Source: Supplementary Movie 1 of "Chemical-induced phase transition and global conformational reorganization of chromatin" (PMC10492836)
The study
The authors use super-resolution imaging to look for small chemicals that change the physical state of chromatin in cells. One of those tested is adriamycin (doxorubicin), a chemotherapy drug known to bind DNA and interfere with chromatin. They study it in cancer cell lines, primary cells and in vitro mixtures.

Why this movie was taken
Adriamycin is itself fluorescent, so it can be followed in live cells without a label. Here mouse embryonic fibroblasts are filmed live on an Airyscan 2 microscope (about 120 nm resolution) upon adriamycin treatment. Red is the drug's own fluorescence; no separate DNA, chromatin or membrane marker is described. There is a single panel. White and yellow arrowheads were added by the authors to point out two kinds of feature. The dose for this movie is not stated (1.5 µg/ml is the paper's usual dose). The printed clock runs from 00:00 to 00:56; its units are not given, but the text describes about an hour of imaging, so it is probably hours:minutes. No scale is given.

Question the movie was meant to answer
Where does adriamycin signal appear in a living cell over time, and does its distribution or texture change?

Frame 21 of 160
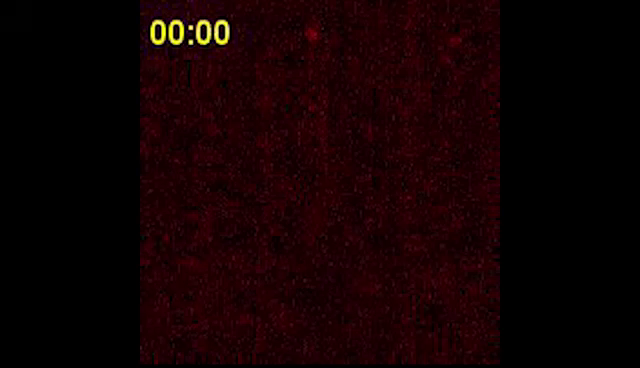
The cell being filmed is a mouse embryonic fibroblast, with a nucleus whose DNA is wrapped around histones. In mouse cells generally, open chromatin surrounds nucleoli and dense chromocenters, where AT-rich satellite repeats cluster. Adriamycin is a small, weakly basic amphipathic molecule: its uncharged form crosses membranes, and its flat ring system slides between DNA base pairs, preferring GC-containing sites. From other work, it traps topoisomerase II on DNA and can dislodge histones (PMC8597086); as a weak base it can also collect in acidic lysosomes (PMC7882688). Because the drug is its own reporter, the movie asks how fast it enters, which compartments hold it, and whether the chromatin it binds changes texture. Brightness will not be a simple count of molecules, since binding to DNA quenches much of adriamycin's fluorescence (PMC12235592).

At 00:00 the fibroblast has not yet accumulated detectable drug. Even brightened fourfold, the adriamycin channel shows no nuclear outline, nucleolus or cell edge. Most of the signal is speckle at the level of noise. One compact spot stands well above it, but with no cell structure visible around it, it could be an autofluorescent granule, a drifting particle or drug in a vesicle. Probably most of the drug is still outside, too dilute to register, although a little could already be bound to DNA and quenched. This frame is therefore the baseline for uptake.

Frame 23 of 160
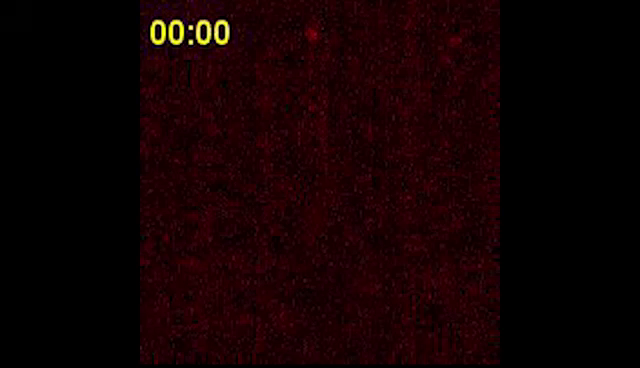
The fibroblast shows no detectable adriamycin uptake over this interval: no nucleus, nucleolus or cytoplasmic compartment emerges from the background. The clock still reads 00:00 and even the fine speckle keeps nearly the same pattern, so this is probably the same exposure held on screen rather than a new look at the cell. The stillness therefore cannot be read as a lag in drug entry, nor as evidence that membranes or efflux pumps are holding the drug out. The few brighter patches stay fixed for the same reason, which leaves open whether they are faint autofluorescence, early drug in vesicles, or just noise. The baseline stands, and the rate of entry can only be judged once the clock advances.

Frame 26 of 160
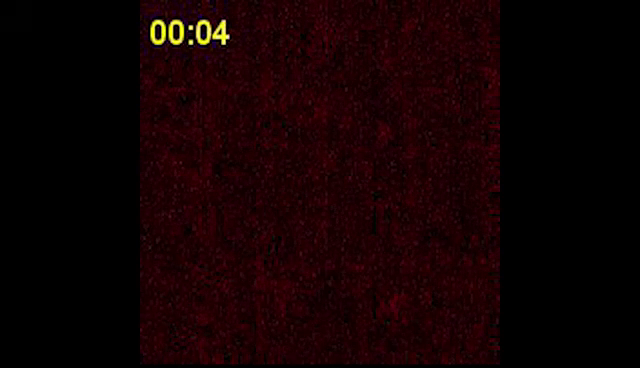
The fibroblast still holds no detectable adriamycin, about four minutes in if the clock reads hours:minutes. This is a genuinely new exposure, since the clock has advanced and the speckle has rearranged, yet no nucleus, nucleolus or cytoplasmic vesicle can be recognised even when brightened. The bright compact spot of 00:00 has gone. It was too strong to be noise, so it was probably a particle or mobile vesicle that left the optical section, not anchored drug. The other faint patches have not kept their places either, which favours noise over stable autofluorescence or drug-loaded lysosomes.

So the lag is now real, but it is a lag in visible signal, not necessarily in entry. Adriamycin is mostly protonated at neutral pH, so only its small uncharged fraction crosses the plasma membrane readily, and in HeLa cells nuclear drug fluorescence rose about 20-fold between 10 and 150 minutes (PMC3445590). The first molecules to reach the nucleus would probably intercalate into abundant free DNA sites and be quenched, hiding early binding. The frame cannot separate slow entry from quenched drug.

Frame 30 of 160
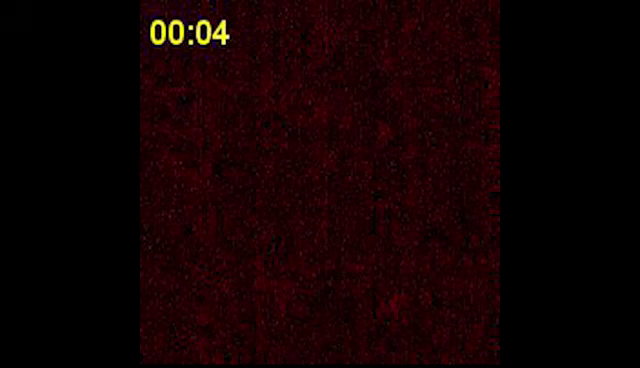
The fibroblast shows no further adriamycin uptake here, and none could be expected: the clock still reads 00:04 and the speckle repeats almost unchanged, so this is the same exposure held on screen, not a second look at the cell. No nucleus, nucleolus, cytoplasmic vesicle or cell edge emerges, and the few brighter patches stay put because the image is repeated, not because drug is anchored in an organelle.

The hold therefore adds no time to the lag. The evidence remains two separate exposures, at 00:00 and 00:04, both without detectable drug in any compartment, and slow entry and quenching on DNA remain equally open. The next advance of the clock is the next real test: a nuclear outline appearing first would point to DNA-bound drug becoming visible, whereas cytoplasmic spots first would favour trapping in acidic vesicles.

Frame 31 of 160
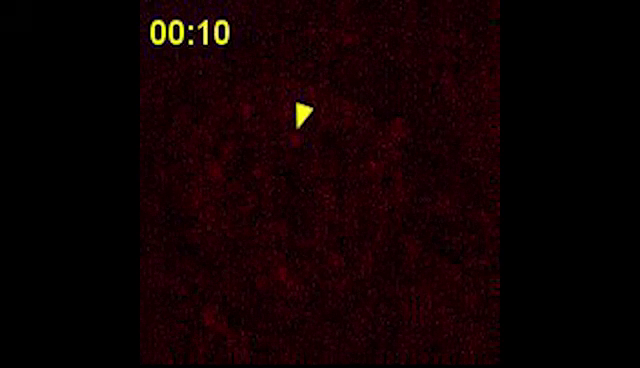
By 00:10 the fibroblast is beginning to hold detectable adriamycin, and it shows both as small foci and as a faint haze with the size and shape of a nucleus. About seven weak, rounded spots now rise clearly above the noise, more than at 00:00 or 00:04, and the authors' first yellow arrowhead points to one of them. Most lie within a rounded domain that, even with the foci left out, is about 1.2 times as bright as its surroundings; no such domain stood out in the two earlier exposures.

The foci are therefore probably nuclear. They could be compact chromatin domains such as chromocenters, where dense DNA offers many binding sites, while the haze would be drug spread through the rest of the chromatin, partly quenched. Acidic endosomes or lysosomes lying over the nucleus remain possible, and at least two faint spots outside the domain could be vesicles. Foci that wander independently would favour vesicles; foci that hold their relative positions in the nucleus would favour chromatin.

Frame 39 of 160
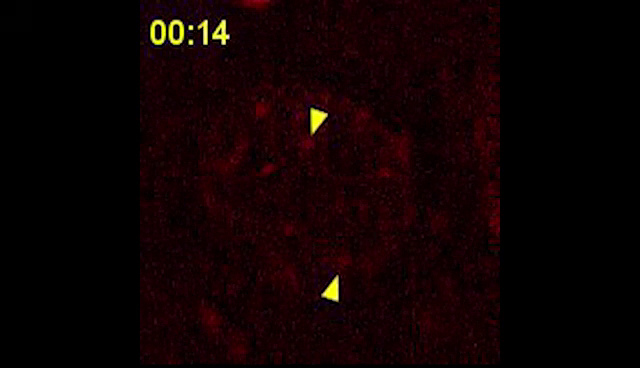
The fibroblast nucleus is gaining adriamycin, and by 00:14 the drug traces it more clearly: the faint rounded domain of 00:10 is now about 1.4 times as bright as its surroundings, up from 1.2, with a distinct margin along one shoulder and several stronger foci within it. The authors mark a second focus toward its opposite end, though this one is barely above noise.

The originally marked focus and several neighbours have shifted in roughly the same direction while approximately keeping their spacing. That favours sites anchored in one structure, such as chromatin in a shifting or rotating nucleus, over independently transported vesicles. A patch outside the domain hardly moved, so stage drift alone is a poor explanation, but two exposures of such weak signal cannot settle it.

Brighter patches have also appeared outside the domain, one of them at the very margin of the field. They could be drug in acidic vesicles, but no cell edge is visible to show that they belong to this fibroblast. The patchy nuclear signal could reflect local drug enrichment or uneven quenching by DNA; chromatin reorganisation cannot yet be inferred.

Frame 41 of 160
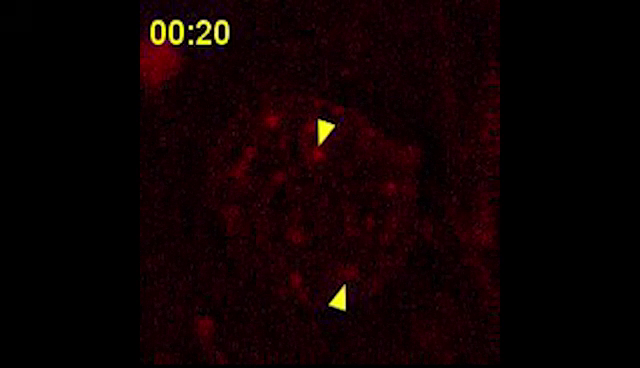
The fibroblast nucleus is accumulating visible adriamycin, and by 00:20 the drug reveals it as a faint rounded domain holding about ten foci, several brighter than at 00:14. The authors' first focus, the one near the nuclear shoulder and others are recognisable from before. They have shifted together by similar amounts while keeping their spacing, whereas patches outside moved differently. This strengthens the case for sites anchored in chromatin, carried by a drifting and perhaps slightly rotating nucleus; vesicles lying over it are now less likely.

The number and scatter of foci suit chromocenters, where tightly packed DNA could offer many binding sites despite adriamycin's GC preference, but without a DNA marker that is a guess. Brightening of existing sites suggests drug loading into structures already there, not newly formed condensates, though reduced quenching would look similar.

Outside the nucleus, a large diffuse body about as bright as the strongest foci now sits at the field's edge. At 00:14 a patch of similar brightness lay at a different point on the margin, so this may be one mobile body or two separate ones. It could be clustered acidic vesicles or debris, in this cell or a neighbour, and is not good evidence that this fibroblast's cytoplasm is filling.

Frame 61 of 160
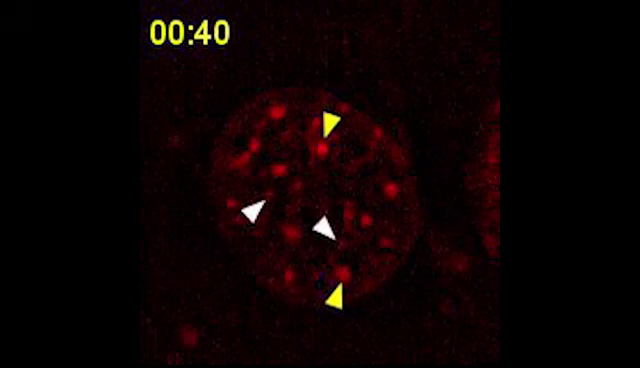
The fibroblast nucleus keeps loading adriamycin, mostly at sites it had already marked. From 00:20 to 00:40 the same foci brighten step by step, the main ones roughly two- to threefold, holding their arrangement without visible fusion, while the haze between them gains little and a smooth nuclear edge emerges. The surroundings darken over the same interval and their noise shrinks too, so the display scale probably changes between exposures. Relative to its surroundings, the chromatin between foci is therefore also filling. This fits drug accumulating on fixed chromatin, with chromocenters still the likeliest candidates. Less quenched binding there could also widen the contrast. The second marked site turns from a broad smear into a compact focus by 00:24, but the whole nucleus sharpens too, so a focus change could explain this as well as compaction.

The white arrowheads, added at 00:36 and 00:40, mark much fainter, smaller features that the authors class as "small fibrous", in contrast to the yellow-marked "large dense" foci. At this resolution they look like short, dim puncta rather than clear fibres. They may be new drug-rich chromatin clusters, or smaller existing ones only now detectable.

The large patch outside the nucleus is gone by 00:24, so it no longer supports sustained vesicular trapping. A mottled domain brightening at the field's edge may be a neighbouring nucleus.

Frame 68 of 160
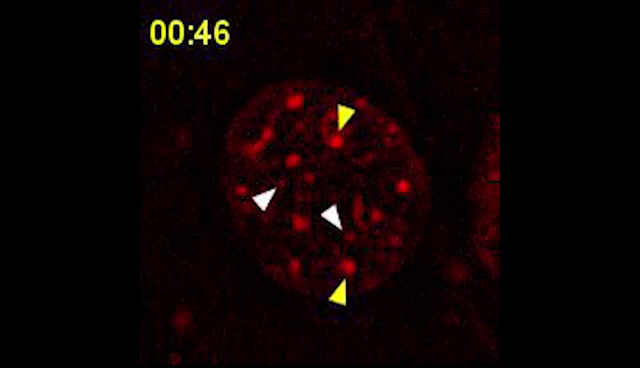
The fibroblast nucleus is still loading adriamycin, and between 00:40 and 00:46 it also turns a few degrees while drifting. The foci share one rotation: those at the top of the nucleus move farthest, those at the bottom least, and their arrangement is almost unchanged. Spots outside move in other directions, so this is nuclear motion, probably driven by cytoskeletal forces, rather than stage drift. It is the strongest evidence yet that the bright foci are anchored in chromatin.

Established foci brighten modestly without visible fusion, while the nucleoplasm becomes more granular. Of the two white-marked puncta, the one nearer the lower bright focus is now clearer, and an unmarked spot near the nuclear centre tightens into a distinct focus; the other marked punctum stays faint. Both follow the rotation, so they too are probably chromatin-bound. Drug-induced clustering of chromatin could explain their gain, but so could drug filling existing clusters, or a small focus change as the nucleus turns.

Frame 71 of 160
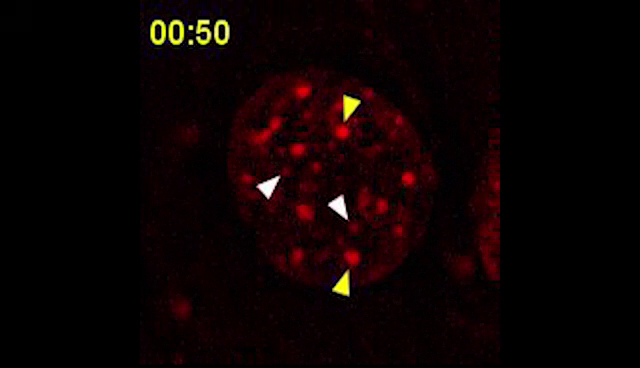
The fibroblast nucleus now holds adriamycin in a largely settled pattern, with little overall gain in signal between 00:46 and 00:50. Every established focus is recognisable and none has fused; even the two touching foci near the upper nuclear edge remain a linked pair. Liquid-like droplets that met would probably round up together, so this fits constrained chromatin, although four minutes is a weak test.

The foci move mainly as a block, with only a degree or two of further rotation. Spots outside the nucleus partly share this shift, so whole-cell or stage drift may contribute here, but the rotation still ties the foci to the nucleus.

Local texture changes are small and mixed. The upper yellow-marked focus and one near the lower flank look more compact, and the fainter white-marked punctum is slightly clearer, while the other white-marked punctum does not brighten and a nearby elongated patch becomes more diffuse. Drug-driven chromatin clustering remains possible, but a slight focus change would produce the same mixture.

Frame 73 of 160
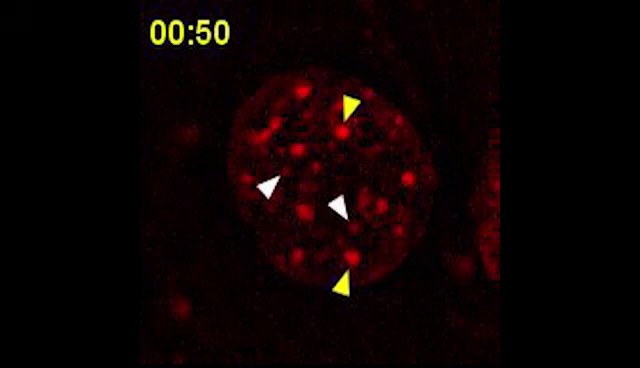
The fibroblast nucleus shows no new adriamycin loading, rotation or chromatin rearrangement here. The clock still reads 00:50 and every focus, including both white-marked puncta, keeps its place, shape and brightness, so this is almost certainly the same exposure held on screen. The stillness says nothing about whether uptake has reached a plateau or the chromatin has become rigid.

What the held exposure does show is how the drug is partitioned at 00:50: bright compact foci, a weaker nucleoplasmic haze, and only a few blurred spots in the surrounding cytoplasm. Because intercalation into DNA quenches adriamycin, the contrast between foci and haze need not equal the contrast in bound drug; the dim chromatin between foci could hold a good deal of it. Whether the white-marked puncta are growing clusters or small existing ones gradually filling must wait for the next exposure.

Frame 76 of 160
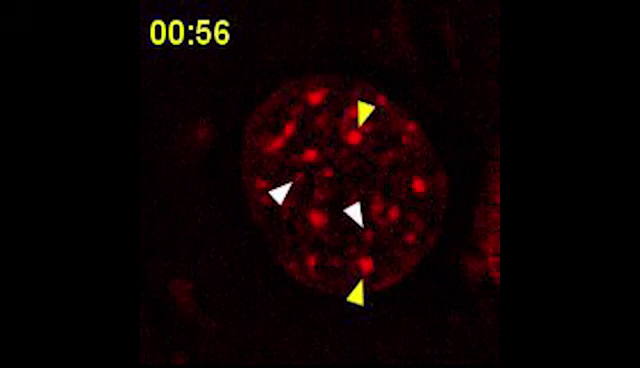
The fibroblast nucleus ends the timed recording with adriamycin still concentrated in the same chromatin-anchored foci, several a little brighter at 00:56 than at 00:50; the very brightest are near the top of the display range and could not show much further gain. The nucleus moves almost as a rigid body with barely any rotation, and its foci travel together without rearranging. Two spots outside it share most of the shift, a third moves across it, and the neighbouring nucleus is cut off by the edge of the field, so movement of this cell cannot be told from stage drift here.

Local texture becomes slightly more contrasted: the linked pair near the upper edge looks more rod-like without rounding up, and a small spot on the nucleus's opposite flank emerges from haze. Drug loading, tighter chromatin clustering or a small focus change could each produce this.

The white-marked puncta persist but remain dim. The one near the lower bright focus is marginally clearer, while the other is merely more drawn out, so steady growth of new clusters is not established. Visible drug is clearly enriched in the nucleus, but how much chromatin has reorganised remains open without an independent DNA marker.

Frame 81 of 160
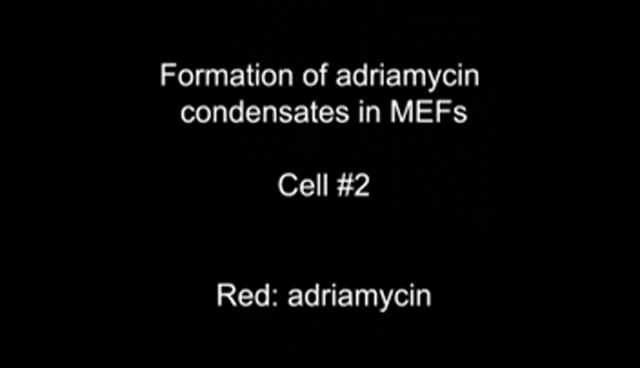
The first fibroblast's record ends here with no further biological change: its nucleus stayed in the same 00:56 exposure until a title card replaced it, so the vanished adriamycin signal is neither drug efflux nor bleaching. The card announces a second fibroblast, so my last note closed the timed recording of the first cell only, not of the whole movie.

The authors call the drug-rich foci "adriamycin condensates". That is their interpretation. In the first cell, the foci kept their arrangement, turned with the nucleus and did not visibly fuse, which fits drug gathering on anchored chromatin but does not establish phase separation or new assembly.

The second cell is an independent test. If its foci also brighten at fixed nuclear sites, loading of existing chromatin domains, probably chromocenters, becomes more convincing. Foci arising in chromatin already visibly filled with drug, then growing or merging, would favour drug-induced condensation.

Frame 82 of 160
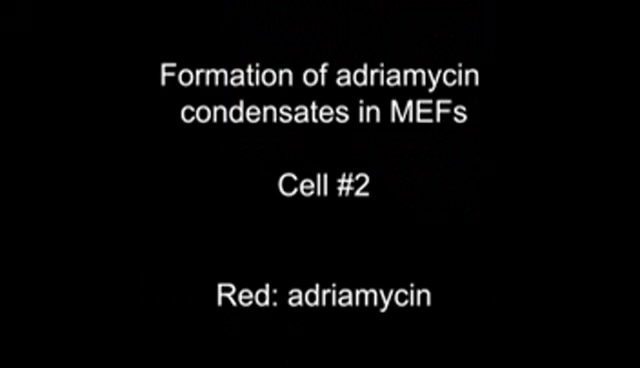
No fibroblast is on view in this interval: the title card for the second cell is simply held, so the frames add nothing about adriamycin entry, its nuclear partition or chromatin texture. The dark background here is not a pre-drug baseline for that cell; its own first exposure will have to supply one. Until then the reading from the first cell stands, with drug gathering at chromatin-anchored foci and new condensate assembly not yet established.

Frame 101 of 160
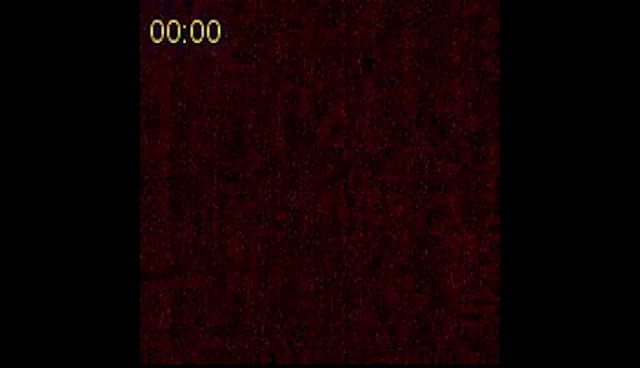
The second fibroblast starts as the first did, with no adriamycin detectable in any compartment at 00:00. Even brightened fourfold, its nucleus, nucleoli and cell edge do not separate from the background, and the few slightly brighter patches are no stronger than the noise and compression texture, so none can be called a chromocenter or a drug-loaded vesicle.

The weak, field-wide haze is probably not a picture of drug outside the cell: if fluorescent medium were being resolved around a fibroblast that had not yet filled, the cell should appear as a darker silhouette, and none is seen. A little drug already quenched on DNA would still be invisible.

This exposure gives the second cell its own baseline, so foci that appear later cannot be strong fluorescence present from the start. It does not show that the underlying chromatin clusters are absent, because without a DNA marker, pre-existing chromocenters stay dark until drug reaches them.

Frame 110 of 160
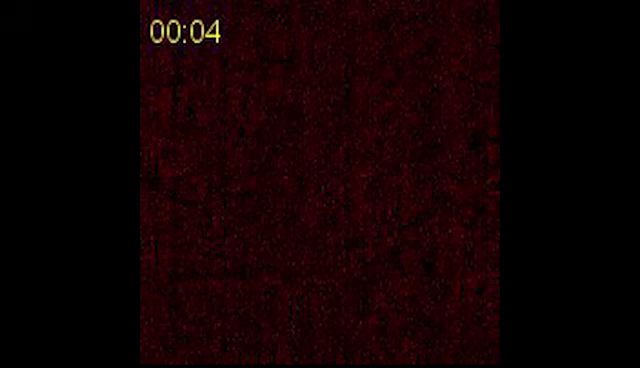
The second fibroblast still holds no detectable adriamycin at 00:04. This is a new exposure, with the speckle rearranged and the brighter patches of 00:00 not recurring in place, yet no nucleus, nucleolus or vesicle separates from the background. The few patches now slightly brighter keep their places only because this exposure is held on screen, so they are not evidence of anchored drug.

The first cell was equally blank at this time, so both share an early lag in visible signal. That makes an oddity of one cell, such as unusually strong efflux, a less likely cause. A common limit is more probable: slow membrane crossing by the small uncharged fraction of drug, quenching of the first DNA-bound molecules, or simply a detection threshold not yet reached. The lag itself cannot separate these. In the first cell, foci rose just above noise by 00:10, so the next exposures will test whether this cell follows the same schedule.

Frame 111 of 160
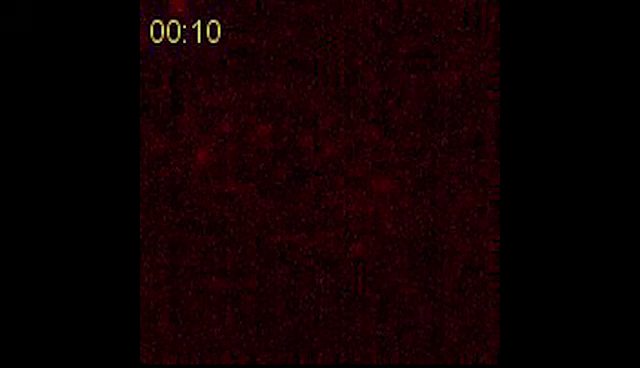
The second fibroblast is starting to hold detectable adriamycin at 00:10, and as in the first cell the drug shows as weak separate foci over a faint nuclear haze. About six rounded spots now rise above background where the 00:04 exposure had none as strong. One is clearly the strongest, while fainter ones cannot be told from noise. Several lie within an oval domain that, even with the foci left out, is about 1.2 times as bright as its surroundings and is not detectable at 00:04, so the nucleus is probably already filling.

The first cell crossed the same threshold at the same clock time, so the lag probably reflects shared limits of drug supply, membrane crossing and detection rather than one cell's efflux. If both cells were filmed in the same dish, however, the agreement is less independent than it looks.

Most spots are probably chromocenters or other dense chromatin loading drug, though acidic vesicles lying over the nucleus could look the same. Their appearance cannot separate new condensates from existing clusters becoming visible. The test is whether they keep their spacing as the nucleus grows clearer around them.

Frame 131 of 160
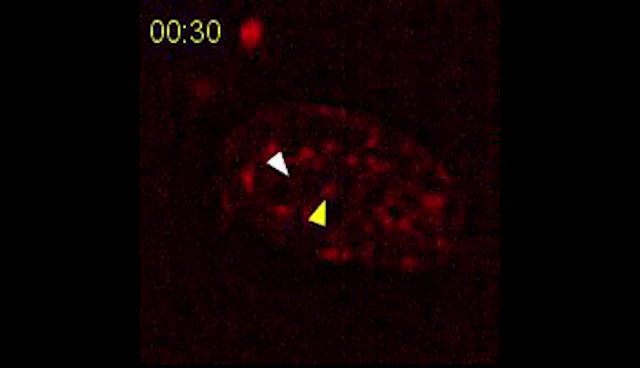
The second fibroblast's nucleus fills with visible adriamycin between 00:10 and 00:30, and its early foci pass the spacing test. The strongest spots at 00:10 can be followed to foci in an oval nucleus that becomes distinct from 00:14; their arrangement barely changes while they brighten. This repeats the first cell and favours drug loading onto anchored chromatin, probably including chromocenters. By 00:30 one group surrounds a dark hollow, possibly chromatin around a nucleolus.

The yellow-marked site, one of the authors' "large dense" class, comes up later than the strongest foci: nothing distinct is there at 00:14, a trace appears by 00:20, and a compact focus is clear by 00:24. It is not alone, since several other modest foci cross the detection level at 00:20 to 00:24. Late appearance therefore does not by itself show new clustering; a site holding less drug would look the same. The white-marked site has no convincing focus yet.

Outside the nucleus, one large spot brightens strongly, perhaps an acidic drug-trapping compartment or a micronucleus. It drifts broadly with the nucleus, so cell or stage movement is shared, and common drift alone does not prove nuclear anchoring.

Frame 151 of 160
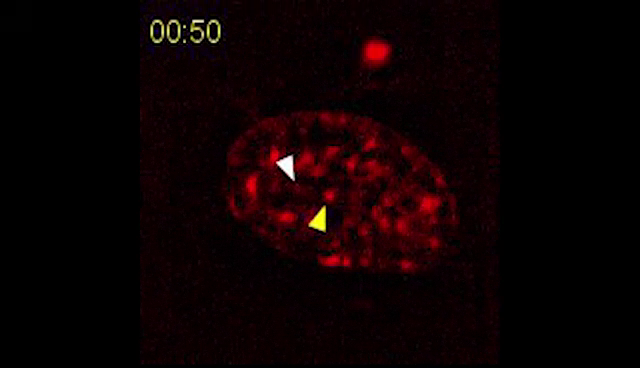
The second fibroblast's nucleus keeps loading adriamycin onto a nearly fixed chromatin layout. From 00:30 to 00:50 established foci brighten in place, most by about half to twofold, and the linked pair at the lower edge stays linked without rounding up. Fainter chromatin between foci fills in, and a thin peripheral rim sharpens, probably heterochromatin tethered to the lamina, where dense DNA offers many binding sites.

The yellow-marked site doubles in brightness in step with other foci of similar strength, and its width hardly changes. That is what steady loading of a dense site would do; it gives no sign of chromatin being drawn inward, though compaction below the resolution would be missed. The white-marked site still has no compact focus. In some exposures a faint short strand lies there, which fits the authors' "small fibrous" class but is close to the surrounding texture. The dark hollow becomes less distinct, weakening its nucleolar reading.

The large spot outside moves about half a nuclear length past the nucleus, so it no longer shares the nucleus's drift. This favours a separate drug-rich body, perhaps a large acidic compartment or debris, over one tethered to the nucleus.

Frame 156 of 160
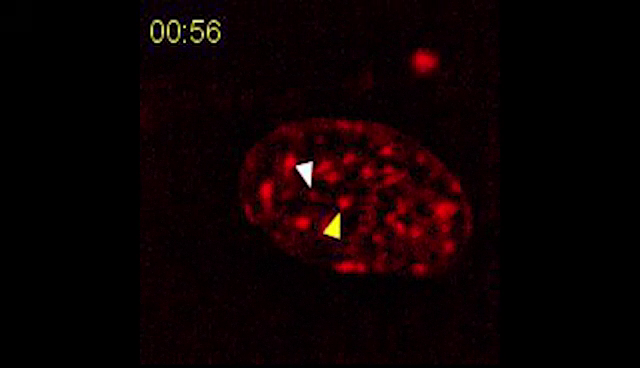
The second fibroblast's nucleus still concentrates adriamycin in the same chromatin layout at 00:56, now with sharper contrast between foci and the chromatin around them. Several foci, including the late yellow-marked one and its neighbour toward the near end of the nucleus, look brighter or rounder. The white-marked site finally shows a faint punctum where 00:50 had only a dim streak. New local clustering could produce it, but so could drug reaching an existing small cluster or a slight focus change, and a single exposure cannot show growth.

The gap between the linked foci at the lower edge has nearly closed, leaving a continuous bar. They may be coalescing, but the bar has not rounded up as a freely flowing droplet should, so tethered chromatin remains the better reading.

The foci shift together with almost no rotation, while the large outside spot travels about three times as far and dims slightly, confirming that it is not tethered to the nucleus.

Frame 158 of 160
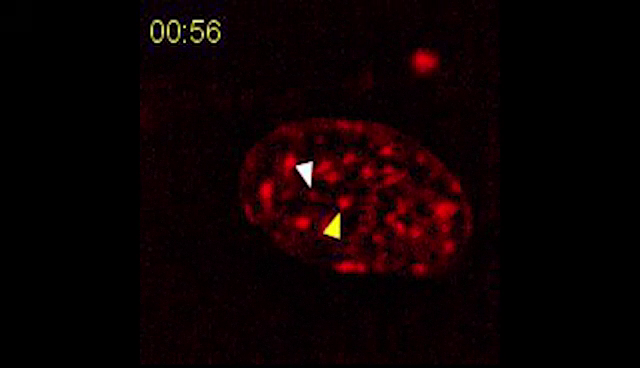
The second fibroblast's nucleus shows no further adriamycin loading, movement or chromatin rearrangement: the clock stays at 00:56 and every focus keeps its place and brightness, so this is almost certainly the same exposure held on screen. The stillness cannot show that uptake has levelled off, that the bar at the lower nuclear edge has stopped coalescing, or that the faint white-marked punctum is stable.

Across both cells, visible drug gathers mainly in the nucleus, as foci over a weaker haze from 00:10 onward, and the foci largely keep their arrangement. That favours loading onto anchored chromatin, probably including chromocenters. The yellow-marked focus that seemed late fits the same account: it reached half its final brightness at about 33 minutes, against a median of about 30 for the nucleus's foci, so it was a site slow to cross detection rather than an outlier. Drug-induced clustering is not excluded, but drug fluorescence alone cannot separate new condensation from filling, altered quenching or a focus change.

